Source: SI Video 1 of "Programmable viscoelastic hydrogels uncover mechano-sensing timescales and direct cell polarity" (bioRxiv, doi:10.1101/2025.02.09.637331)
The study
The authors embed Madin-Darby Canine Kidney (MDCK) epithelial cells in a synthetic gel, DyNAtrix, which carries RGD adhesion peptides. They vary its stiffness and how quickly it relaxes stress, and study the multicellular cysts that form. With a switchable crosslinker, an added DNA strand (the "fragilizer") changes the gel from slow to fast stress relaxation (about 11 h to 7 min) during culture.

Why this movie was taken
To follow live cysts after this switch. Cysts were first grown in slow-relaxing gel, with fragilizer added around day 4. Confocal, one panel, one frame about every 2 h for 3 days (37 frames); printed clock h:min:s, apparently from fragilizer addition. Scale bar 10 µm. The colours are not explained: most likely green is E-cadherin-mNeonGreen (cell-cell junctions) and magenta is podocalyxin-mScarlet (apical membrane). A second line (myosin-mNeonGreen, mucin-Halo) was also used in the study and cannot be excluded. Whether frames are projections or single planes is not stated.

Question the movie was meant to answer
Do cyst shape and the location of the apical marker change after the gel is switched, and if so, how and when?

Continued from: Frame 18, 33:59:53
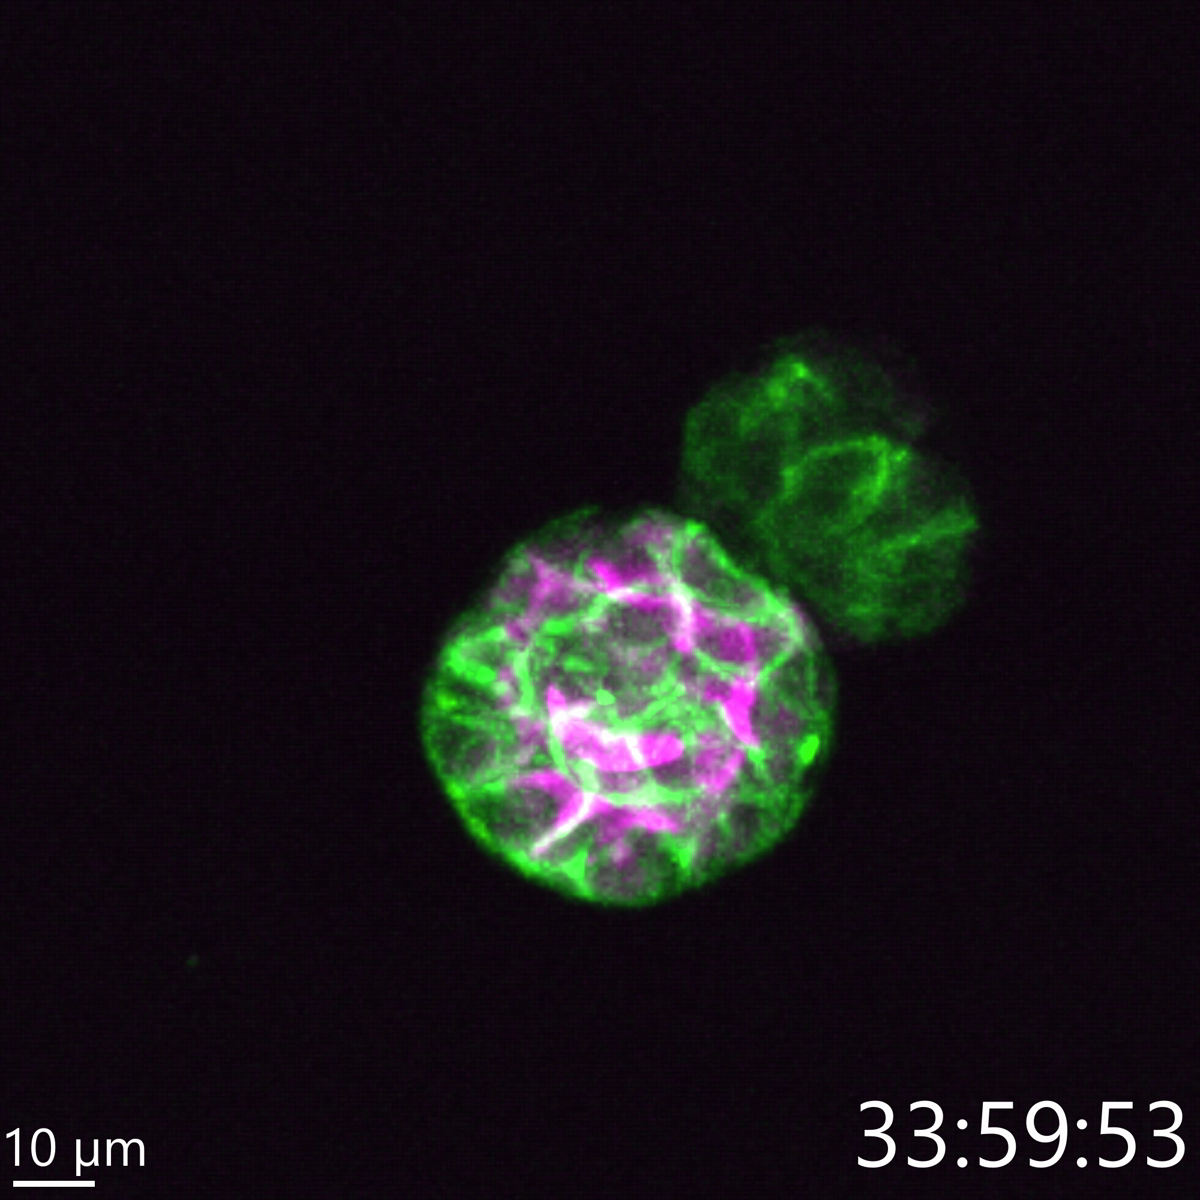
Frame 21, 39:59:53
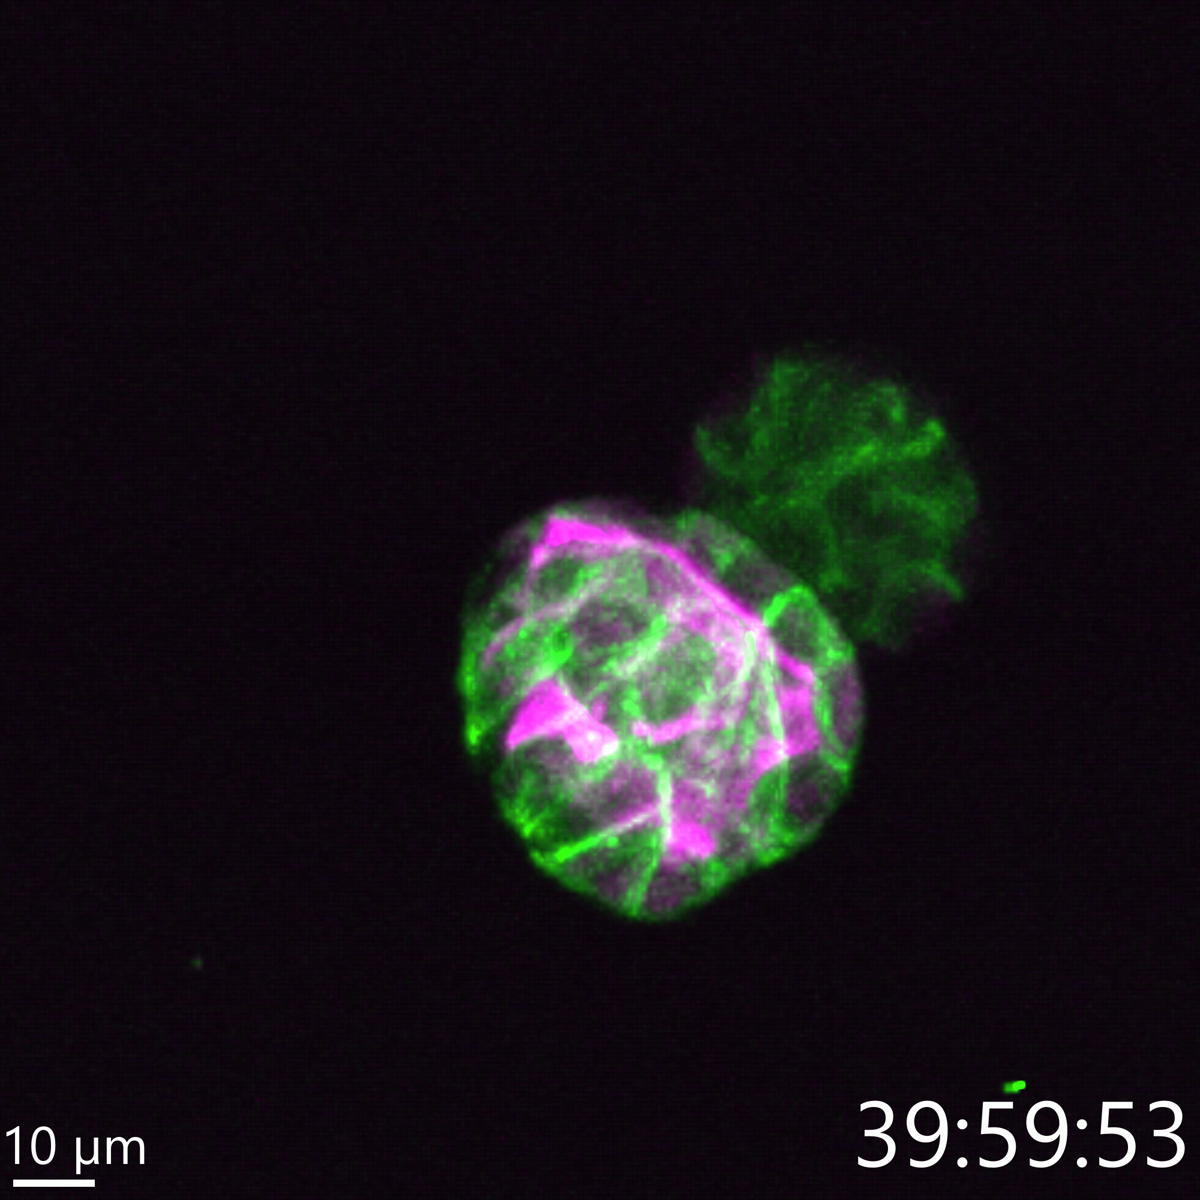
The larger cyst is drawing its apical surface toward one side. Podocalyxin, arranged as a broken ring around the central cells at 34 h, forms a band beneath the rim by 36 h, lies closer to the edge at 38 h, and by 40 h is a nearly continuous band, roughly 30 µm long, facing the neighbour. Patches have probably joined as apical clefts connected, though rotation could show a long cleft edge-on. A thin layer, only a few µm in places, still separates the band from the gel, while junction-outlined cells cover it beside the neighbour. This is the strongest peripheral shift so far, but not inversion: other pockets remain deep. The cyst flattens at 36 h, then becomes round and slightly angular, without clear growth.

The neighbour's two lobes were transient. By 40 h its junctions radiate to a scalloped edge, as expected if its cells bulge outward. The apical marker at that edge is weak, less than half its level at the switch, so it gives little support to an apical-out reading.

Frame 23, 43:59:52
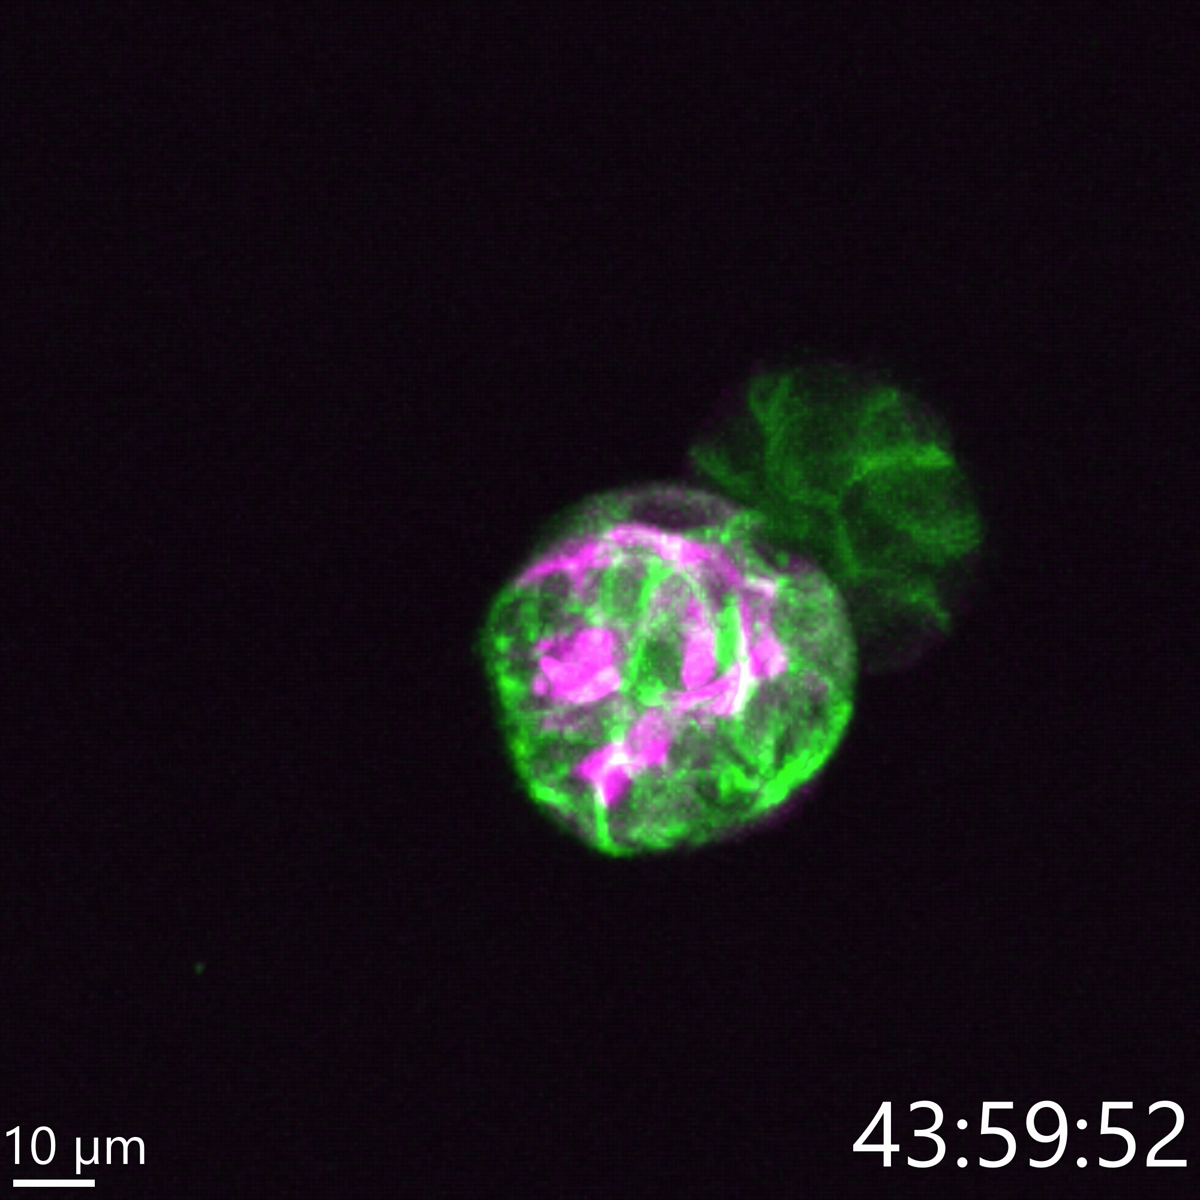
The larger cyst is drawing its apical surface back inward and becoming more compact. The podocalyxin band that lay just under the rim breaks into thicker patches by 42 h. By 44 h it forms an arch with cells about 5 µm deep covering it at its crest, so the peripheral shift was temporary and polarity remains apical-in. Rotation could also have turned a lumen edge away from the rim.

The other podocalyxin pockets still surround a core of now elongated, junction-outlined cells, supporting the idea that interior cells keep the lumen divided.

Between 42 and 44 h the diameter falls from about 50 to 46 µm, the first clear shrinkage. Contraction or lumen fluid loss could cause this. Both markers also lose total signal, by roughly a fifth and an eighth, so a smaller sampled slice is a serious alternative. The junction marker strengthens along part of the gel-facing rim, perhaps where lateral junctions are viewed obliquely.

The neighbour's scalloped edge smooths, and its junctions now outline large polygonal cells meeting near the centre. Faint apical marker persists at its outer edge, with no bright lumen.

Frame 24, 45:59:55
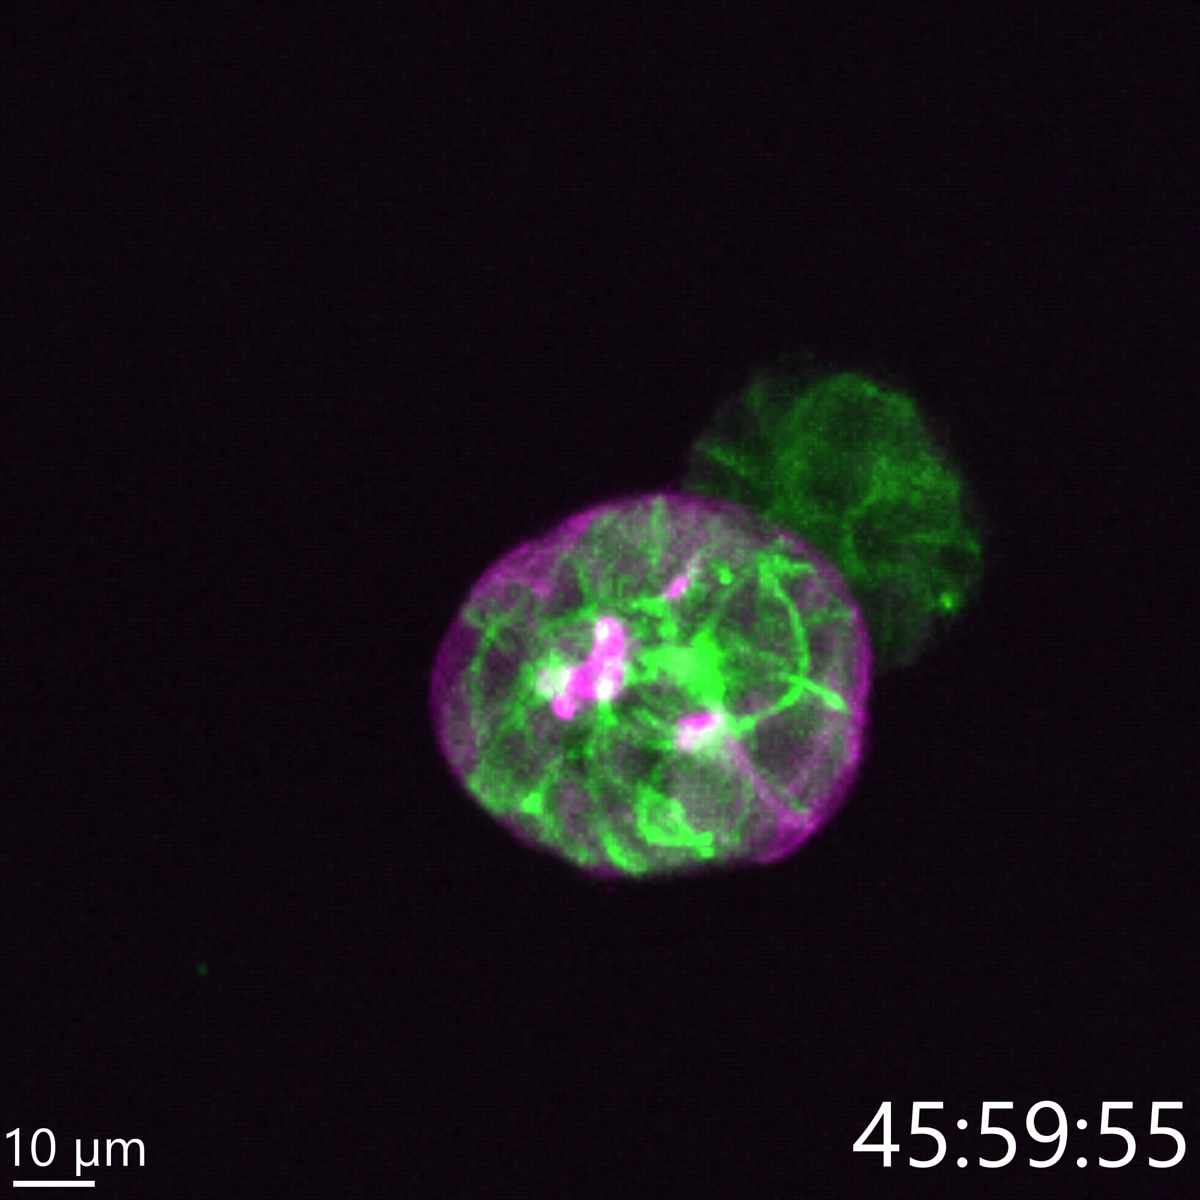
The larger cyst is now inverting its polarity: within one 2 h interval, podocalyxin becomes the dominant marker on about four fifths of its free gel-facing surface, up from about a tenth, while the bright area of the internal pockets falls by about 70%. The rim had stayed mostly free of strong apical marker for 44 h, so rotation or a depth shift alone is an unlikely explanation. A faint fringe outside the junction-rich rim at 44 h may have been the start.

The junction marker changes in the opposite direction, leaving much of the rim and concentrating between interior cells. It persists at the edge where podocalyxin is weakest, so inversion is incomplete.

From one shrunken pocket a thin podocalyxin line runs radially out to the coat, as a narrow neck between lumen and surface would. That favours lumens opening outward and turning the tissue inside out, a collective eversion described in other MDCK cysts, where breaks in cell-cell adhesion may start it (PMC13405224). Retrieval of podocalyxin from lumens and delivery to the outer membrane could still contribute. Blocked β1 integrin also gives inverted MDCK cysts (PMC3399788), but as they form, so it is a weaker parallel.

The compaction at 44 h was brief: the cyst is now about 55 by 48 µm. The neighbour's cell outlines blur, without comparable redistribution.

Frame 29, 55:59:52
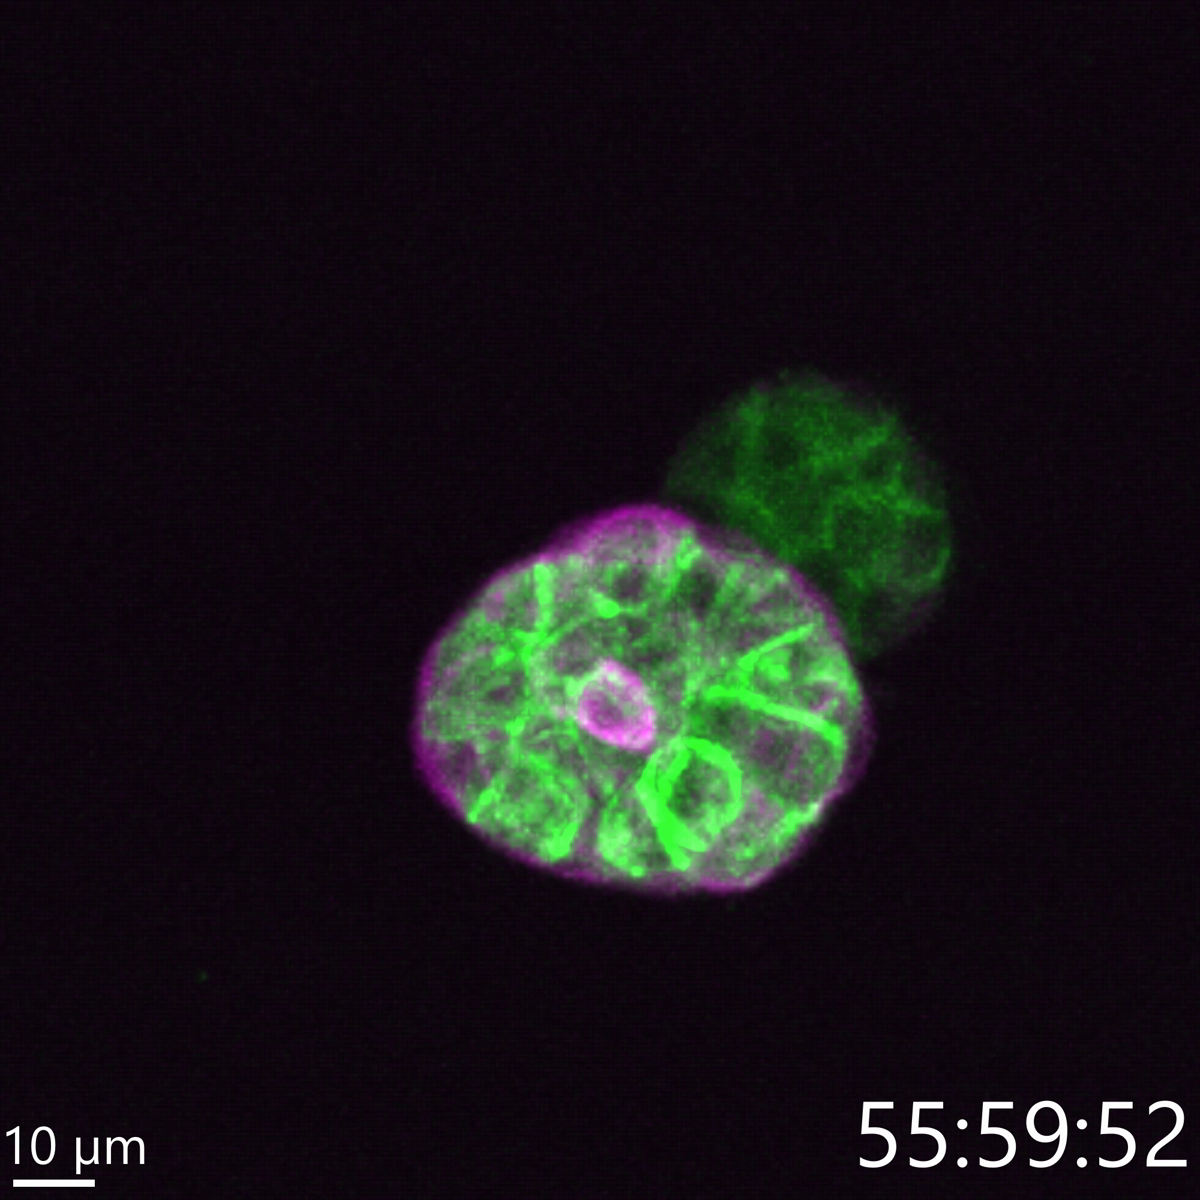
The larger cyst is completing and holding its inverted polarity, so the flip at 46 h was a lasting switch, not a passing rotation. Podocalyxin covers nearly the whole free gel-facing surface by about 50 h and now lines edges where it was weak. The junction marker lies inside this layer, in spokes between cells, as expected if the outward faces have become apical.

At 48 h the pocket nearest the gel is a podocalyxin-rich wedge about 10 µm long that joins the coat; by 50 h it is gone and the coat is brightest beside that site. This is what a lumen opening onto the surface would leave, and supports eversion over purely vesicular delivery. The last deep pocket does not open: it becomes a ring by 50-54 h, about 10-12 µm across, with a smaller ring beside it at 52 h only. It is probably a sealed residual lumen or an apical-lined vacuole, so the eversion, if that is what it was, left one compartment behind.

A bright junction-marker ring near the rim persists from 48 h, too long for mitosis. It may enclose an internalised cell with E-cadherin contacts. The inverted cyst hardly grows, and the neighbour mainly rounds up.

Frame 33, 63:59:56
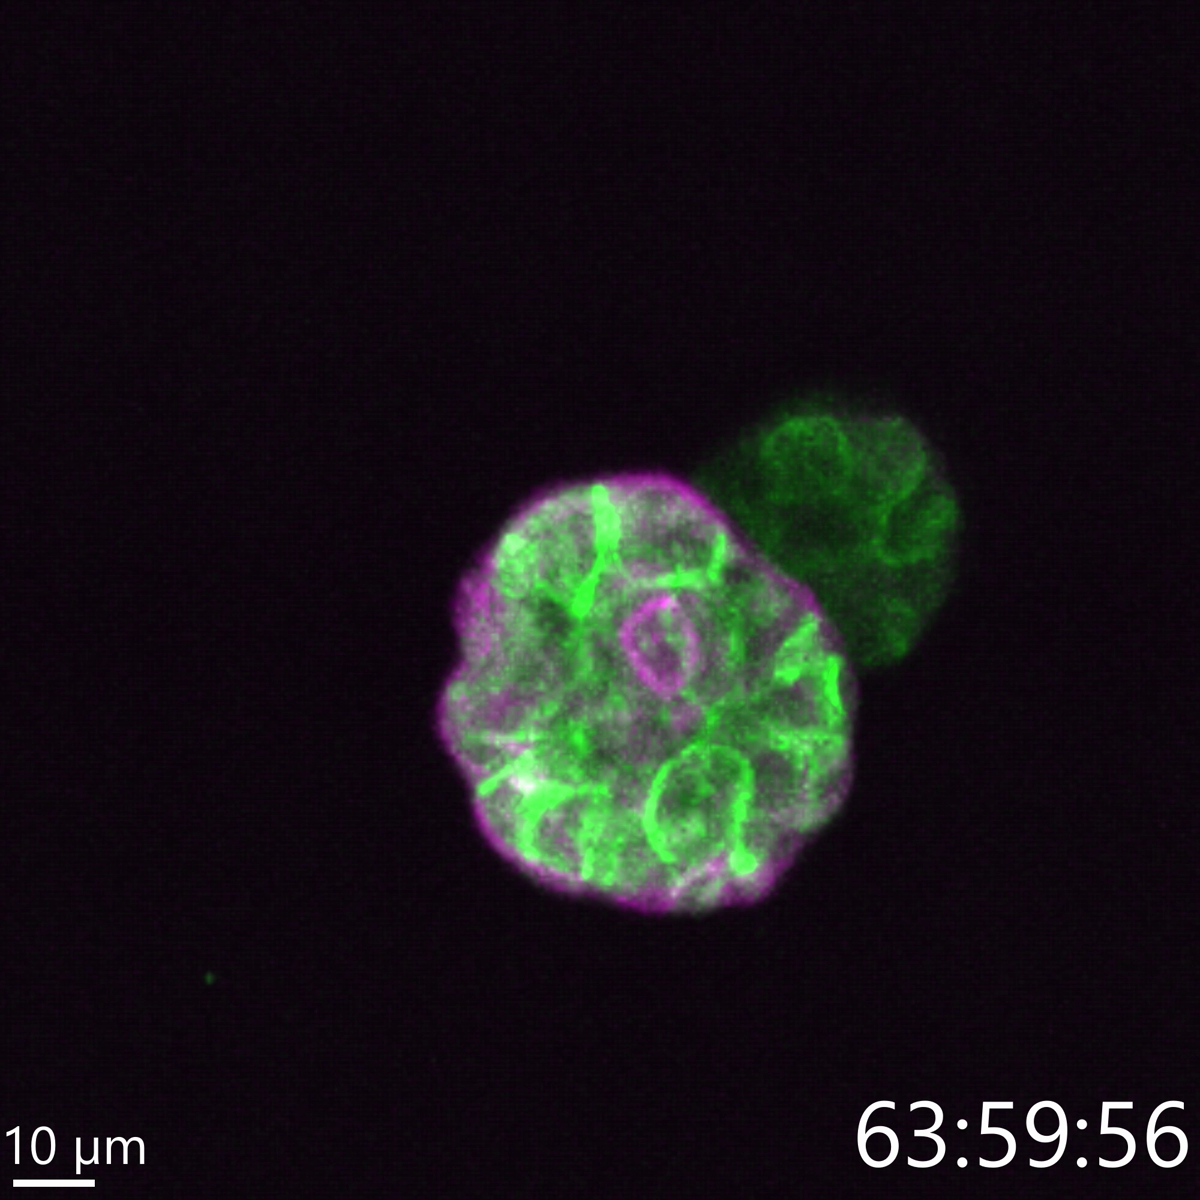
The larger cyst is maintaining its apical-out state and rebuilding its cell arrangement around it. Podocalyxin still coats nearly all the gel-facing surface 18 h after the flip. By 62-64 h the strongest junctions form short spokes just beneath this coat, while the centre is more diffuse, as expected if outer cells now join near their outward apical faces.

The outline stays smooth until 58 h, then becomes lobed, with a clear indentation at 64 h. Individual cells are probably bulging into the yielding gel. Overall width and height change too little to show clear growth.

The internal podocalyxin ring persists at about 9-12 µm but dims from 62 h, perhaps through slow retrieval, although a depth shift could also dim it. The bright junction ring enlarges by 60 h, is not recognisable at 62 h, and at 64 h a similar profile opens toward the rim. My internalised-cell reading is therefore weaker; this may be a surface cell cut obliquely.

The neighbour's rounded cell outlines shift, without clear podocalyxin redistribution.

